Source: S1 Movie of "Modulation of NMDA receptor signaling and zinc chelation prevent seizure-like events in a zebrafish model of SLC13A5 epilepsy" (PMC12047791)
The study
SLC13A5 is a citrate transporter whose mutation causes infantile epilepsy in humans. The authors mutate the two zebrafish versions of the gene, slc13a5a and slc13a5b, and examine larval behaviour, brain structure, metabolism and neuronal activity.

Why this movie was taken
It is the wild-type recording in the live calcium imaging of the midbrain, for comparison with double-mutant larvae. It shows one 3 dpf wild-type larva, with no drug treatment stated, carrying Tg(elavl3:Hsa.H2B-GCaMP6s), a neuron-specific calcium sensor (green, brighter when calcium rises). The larva was raised in PTU to prevent pigment, immobilised with α-bungarotoxin and tricaine, and embedded in agarose. Single panel, single confocal plane, 10X, Airyscan FAST mode. Acquisition was at 9.6 frames per second for about 5 min; the caption says 1,000 fps, and how the 360 frames of this file map onto real time is unsure. No clock, labels or scale bar are seen in the frames supplied.

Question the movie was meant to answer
What calcium activity do midbrain neurons show in a wild-type larva at this age, how often, how strongly and where?

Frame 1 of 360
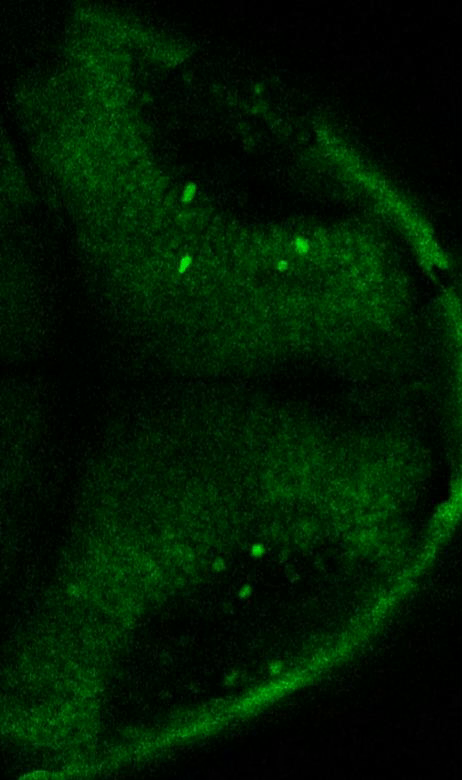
The optic tectum, the main visual centre of the larval midbrain, is seen here as two lobes flanking the dark midline. Each lobe has a dense periventricular layer of neuronal cell bodies and a lateral neuropil, where their dendrites meet retinal axons and other inputs. Because the H2B tag holds GCaMP6s in nuclei, the cell-body layer glows diffusely while the neuropil stays dark apart from a few scattered nuclei, probably superficial interneurons. The continuous bright rim follows the head surface and is probably skin signal rather than neural activity.

When a neuron fires, calcium enters through voltage-gated channels and spreads to the nucleus, so the sensor reports bursts of firing slowly, typically over seconds. This wild-type larva sets the baseline for mutants lacking the citrate transporter. α-Bungarotoxin blocks neuromuscular transmission, but tricaine blocks sodium channels and could dampen central firing.

At this moment most tectal neurons share a low, even signal, consistent with low nuclear calcium. A few isolated nuclei in both lobes, mostly near the border between cell bodies and neuropil, stand out sharply. They may be active neurons, but strong sensor expression or persistently high calcium in unhealthy cells would look the same; only their rise and fall over time can tell.

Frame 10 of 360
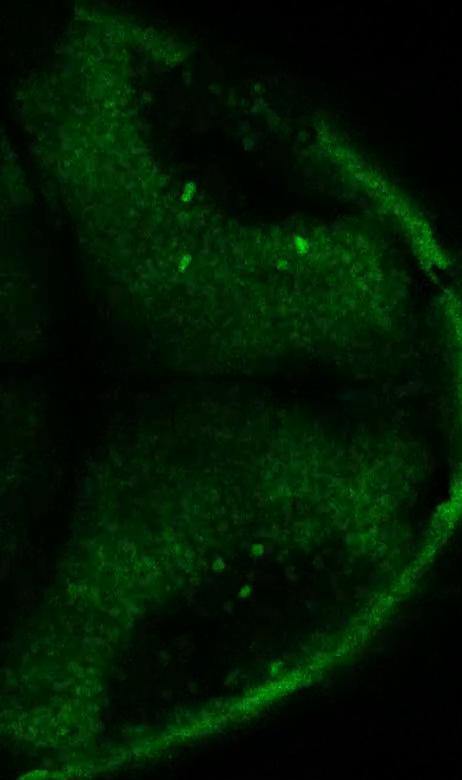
Many of the brightest tectal neurons lose nuclear signal together from the very first frame, in both lobes. The nucleus beside the neuropil at the edge of the opposite layer falls by about 40%, the elongated nucleus deep in the layer and the small nucleus within it by about 30–35%, and the neuropil-edge nucleus by about 20%; several dim nuclei within the neuropil fade too. The large nucleus beside the small one holds its signal, the cell-body layer drops only about 5% and the skin rim barely changes, so a focus shift or general bleaching cannot explain the loss.

A gradual decline fits pumps and exchangers removing calcium while the sensor slowly releases it, so these cells may have been active as the recording began. The shared start points to the imaging light switching on: as a guess, a brief visual response now ending, or light-driven dimming of calcium-bound sensor. The authors' mutant midbrain recording also dims from its first frame, so the decline may not be spontaneous firing. No wave crosses the tectum.

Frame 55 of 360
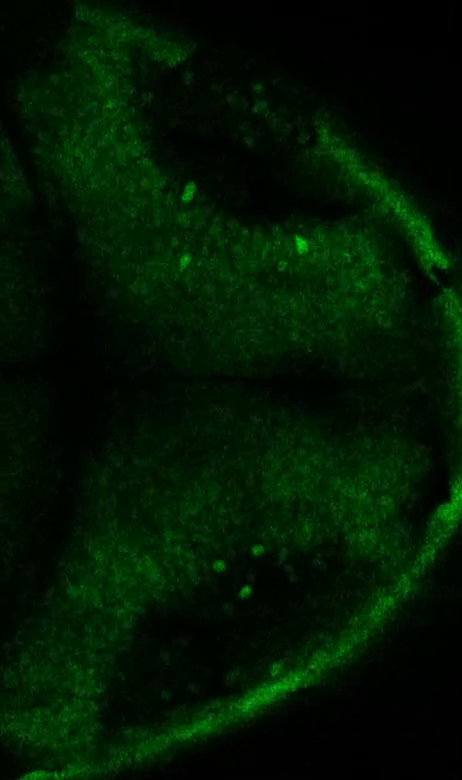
One tectal neuron now fires visibly while the cells that dimmed at the start settle. In the opposite lobe, a nucleus in the cell-body layer near its skin-facing end rises by roughly 40% to a peak around frame 41 and is back at its starting level by about frame 55. Its neighbours do not follow, so this is a calcium transient in a single cell: spikes open voltage-gated channels, calcium spreads into the nucleus, and clearance brings it down again.

The small nucleus, the elongated deep one and the neuropil-edge one lose most of their remaining excess by about frame 20 and then level off. The brightest nucleus beside the opposite neuropil also reaches a plateau, at about half its initial brightness. That fits one shared decline from the start of imaging, with no later burst to refill these nuclei. The large nucleus, and the two neighbours of the brightest nucleus, change little, which fits strong sensor expression or sustained high calcium better than discrete bursts.

No wave or coordinated flash crosses either lobe.

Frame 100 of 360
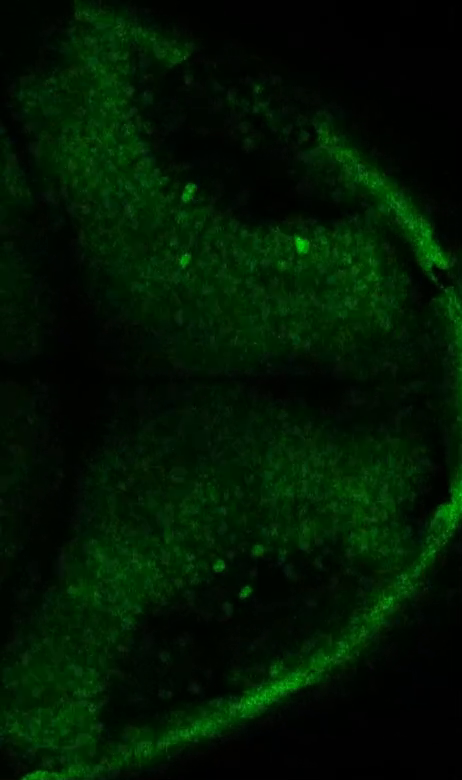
The tectum is quiet: no neuron in either lobe produces a calcium rise clearly above its flicker, and no coordinated activity crosses the cell-body layer. The neuron that fired in the previous interval does not fire again. The elongated deep nucleus has stopped losing signal and stays above its neighbours, so this is probably its own baseline, set by stronger sensor expression or higher resting calcium. The small nucleus stays faint, with no second bout.

The large nucleus and the neuropil-edge nucleus hold their levels. The brightest nucleus beside the opposite neuropil keeps a plateau at about half its starting brightness, which leaves open whether it is a strong expresser or is firing steadily. Its neighbour at the edge of the layer gains about 10%, too slowly for a burst.

How long this silence lasts is uncertain: about 40 seconds if the file spans the full 5 minutes, but only about 5 seconds at the acquisition rate. Subthreshold synaptic input could also continue unseen, because the sensor sits in nuclei.

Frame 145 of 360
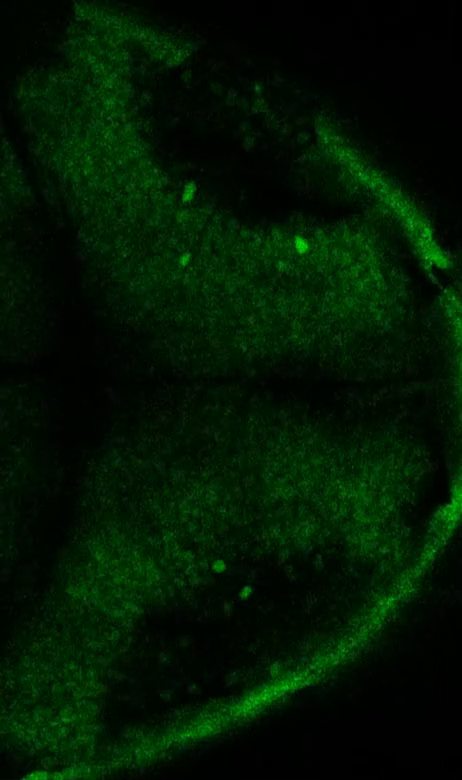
One tectal neuron drops its nuclear calcium abruptly while its neighbours hold theirs. Beside the neuropil of the opposite lobe, the nucleus that had kept a bright plateau falls from about frame 104, loses half its excess within about five frames, is close to its surroundings by frame 115 and does not recover. Two bright nuclei a few cell widths away stay bright, so bleaching or a focus change is unlikely. The cell had probably been firing steadily and stopped, letting pumps and exchangers clear the calcium; loss of drive, local inhibition, or failure of the cell or its sensor are guesses.

Other neurons begin to fire. In the same lobe, a nucleus near the skin-facing end of the cell-body layer rises by about 37%, peaks near frame 138 and decays. In the other lobe, a nucleus at the same end of the layer is rising as the interval closes.

In cultured neurons, a nuclear GCaMP3 took about 2 seconds to half-decay after ten spikes [PMC4244806]. The fall seen here would take about 4 seconds if the file spans 5 minutes, but half a second at the acquisition rate, so the longer span fits better.

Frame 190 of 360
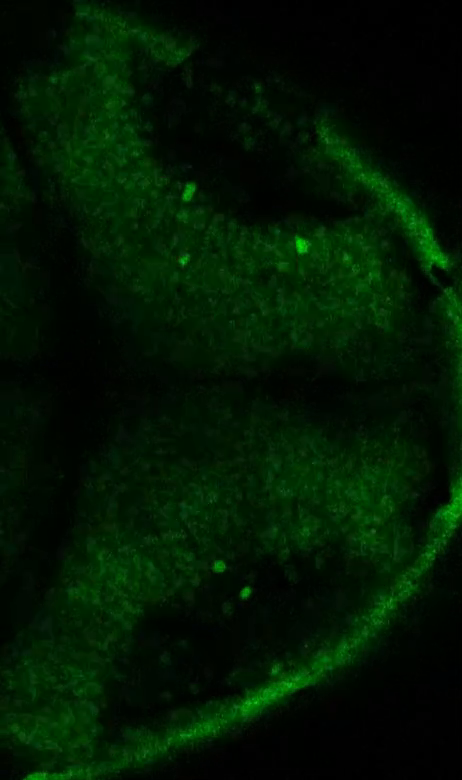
Single tectal neurons fire one after another, in both lobes, with complete rises and falls of calcium. In the lobe with the large nucleus, the cell near the skin-facing end of the layer peaks about 40% above rest near frame 147, and a second cell, deeper in the layer than the elongated nucleus, peaks about 50% up near frame 158. In the opposite lobe, the neuron that fired around frame 41 fires again, rising by about two thirds at frame 177. Each signal fills one nucleus and spares its neighbours, which rules out noise or a focus shift shared by the tissue. Each stays above half its peak for roughly 8–12 frames, faster up than down or nearly symmetrical, as expected of a short burst followed by calcium clearance.

The neuron that lost its signal beside the neuropil does not refill. The large nucleus and the elongated deep one hold steady. The two bright nuclei beside the opposite neuropil gain slowly, by about 5–10%, with no burst-like rise.

Tricaine has therefore not silenced this tectum. In 4 dpf larvae, a standard dose did not significantly reduce tectal activity [PMC11458748].

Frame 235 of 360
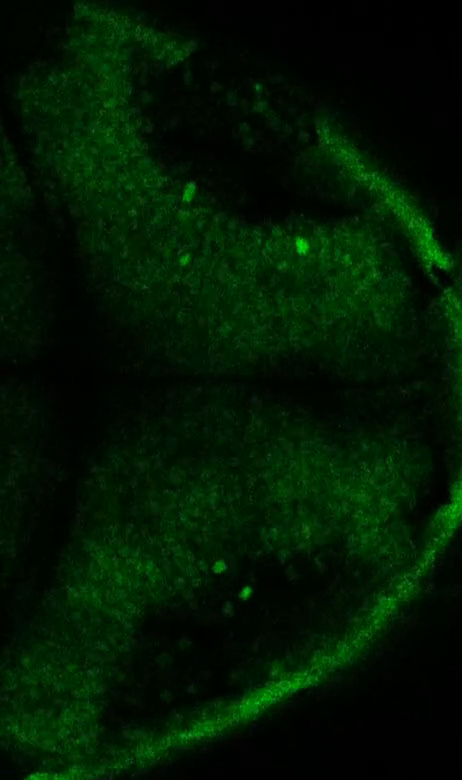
One tectal neuron starts a strong burst near the end of this interval. Deep in the lobe with the large nucleus, toward the midline, a nucleus that had matched its neighbours begins to brighten around frame 220, passes half its rise by about frame 229 and stands roughly 80% above rest at frame 235. The neurons around it, and the elongated deep nucleus farther from the midline, do not change. Spikes in this one cell are therefore admitting calcium faster than pumps and exchangers can remove it, and the slow climb suggests a run of firing rather than a single spike.

Before that, the plane is quiet, with no activity spreading through the cell-body layer. The neuron that went dark beside the neuropil has not refilled. The large nucleus holds its signal and the neuropil-edge nucleus slips by less than a tenth, while the two bright nuclei beside the opposite neuropil keep creeping upward. A change that slow is unlike a burst: it could be a gradual rise in calcium or a slow shift of the tissue through the focal plane.

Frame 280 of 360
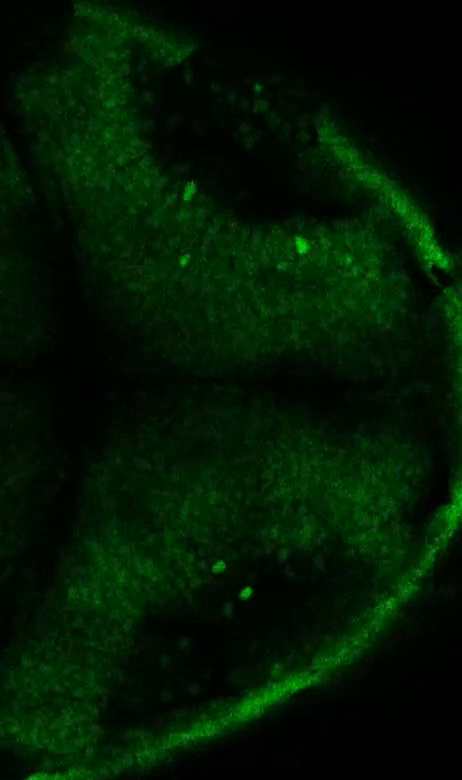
The neuron near the midline finishes its burst and clears its calcium. Its nucleus falls to half its peak by about frame 247, roughly ten frames after the maximum, and reaches rest by about frame 265. The smooth decay in one cell, with steady neighbours, fits firing that stops and calcium that is then pumped out.

A second neuron in the same lobe fires for at least the second time. The cell near the skin-facing end of the layer, which peaked at frame 147, rises again by about a third near frame 261. The same cells can thus be reused, as expected of spontaneous firing or recurring input. A brief brightening near frame 250, at the lateral end of this lobe, is too weak to call.

The elongated deep nucleus stays at its plateau, the cell that went dark has not refilled, and the large nucleus shows no burst. The two bright nuclei beside the opposite neuropil continue their slow gain. Decay to half takes about 8 seconds if the file spans the full 5 minutes, but only about 1 second at the acquisition rate.

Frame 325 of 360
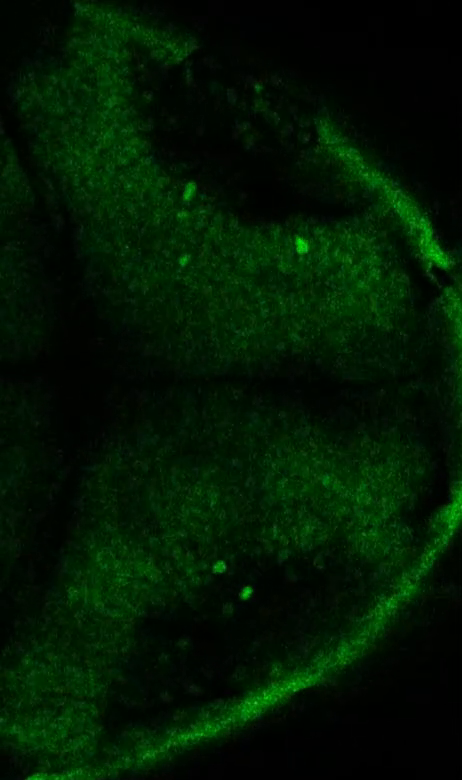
This is the busiest interval so far: several tectal neurons fire in turn, in both lobes. At the neuropil border, a nucleus right beside the large one rises by about 85%, peaks near frame 295 and is back at rest by about frame 306, while the large nucleus shows no matching transient. Two weaker and slower rises follow, one at the lateral end of this lobe and one near the inner edge of the opposite layer; both peak near frame 314, about 40–45% above rest. Their overlap could reflect a shared input or chance. Finally, a nucleus in the middle of the opposite layer begins to climb around frame 316 and reaches about 80% above rest at frame 325.

Each rise is confined to one nucleus, so these are separate bursts with local calcium entry, not a wave.

The small nucleus between the neuropil-edge nucleus and the elongated deep one looks clearer than at the start, but it has brightened gradually over hundreds of frames, with no onset here. Slow calcium gain or a slight depth shift would both explain it. The neuron that went dark has not refilled.

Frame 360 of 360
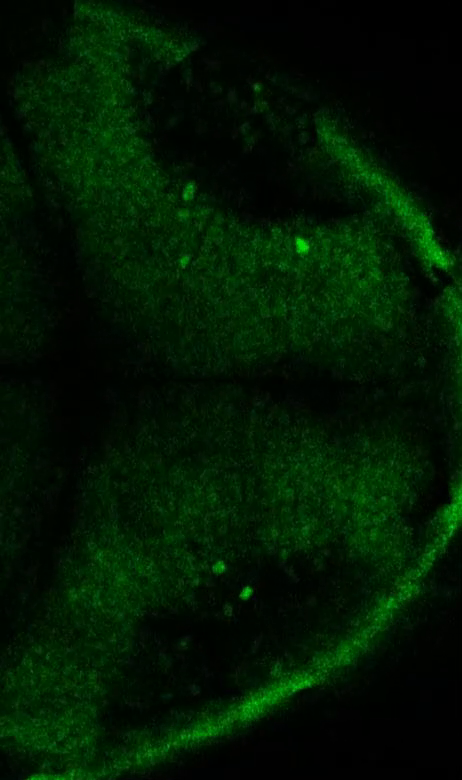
One burst ends and another begins as the recording closes. In the opposite lobe, the nucleus that peaked at frame 325 falls to half its rise by about frame 335 and is near rest by about frame 350, completing a rise and fall in a single neuron. Near the midline, at the skin-facing end of the lobe with the large nucleus, a nucleus starts to brighten around frame 337 and is still climbing at frame 360, at more than twice its earlier level. The steady rise over some twenty frames, with unchanged neighbours, argues against noise; spikes are probably admitting calcium, although the end of the file hides its decay.

The large nucleus also gains about a tenth in the last frames. It was so bright and steady before that a small burst, or a change in a neighbour touching it, are both possible.

The small nucleus between the neuropil-edge and elongated ones is unchanged, and the neuron that lost its calcium never refilled. Activity remains one cell at a time, with no wave across either lobe.

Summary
In this larval tectum, single neurons fire one at a time against a quiet cell-body layer. Spikes open voltage-gated channels, calcium reaches the nucleus, where H2B-GCaMP6s reports it slowly, and pumps and exchangers then clear it.

Many bright nuclei in both lobes lose signal together from frame 1 and level off by about frame 20–55. This shared decline probably marks the imaging light switching on, through a visual response or the sensor itself, rather than spontaneous firing. One neuron beside the neuropil then keeps a plateau until it drops abruptly at frames 104–115 and never recovers.

Brief rises and falls appear from frame 41 and mostly after frame 135: near frames 138, 147, 158, 177, 236, 261, 295, 314 (two cells) and 325, with a last rise still climbing at 360. No wave crossed either lobe, although the two cells peaking near frame 314 overlap.

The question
Where: bursts occurred in about ten neurons scattered through the cell-body layer of both lobes, including the neuropil border and the region near the midline. How often: about twelve clear rises in 360 frames, one cell at a time for the most part; two neurons fired twice. That is about 2.4 rises per minute in this plane if the file spans 5 minutes, and eight times that at 9.6 frames per second. Five minutes at that rate would be about 2,880 frames, eight times the number here, and slow nuclear decay also fits the longer span. How strongly: complete transients rose about 35–85% above rest and mostly stayed above half their peak for about 8–18 frames (7–15 s or 0.8–1.9 s). Tricaine did not abolish firing, and elsewhere a standard dose left 4 dpf tectal activity without a significant decrease [PMC11458748], but some damping remains possible. Slow nuclear reporting and a single plane hide weaker activity. By one looser criterion, the authors' mutant midbrain movie shows about three times as many candidate brightenings; with one larva each and a brighter mutant image, this is only suggestive.

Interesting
1. Two neurons, one per lobe near the skin-facing end of the layer, each fired twice. They could belong to circuits with recurring input or be intrinsically excitable. The repeats are fairly certain; the cause is unknown. Longer recordings, with and without retinal input, would separate these.

2. One neuron held a bright plateau and then dropped within about ten frames. Steady firing that stops is my preferred reading; failure of the cell or sensor is possible. A calcium-insensitive nuclear red reference would separate them, and annexin V would test cell health.

3. Two bright nuclei beside the neuropil of the opposite lobe gain roughly half again over the movie, while two near the skin in that lobe fade steadily. Slow calcium changes are possible, but this lobe also shifts sideways by a fraction of a nucleus, so slow depth drift is the likelier cause; confidence is moderate. Volumetric imaging would test this.

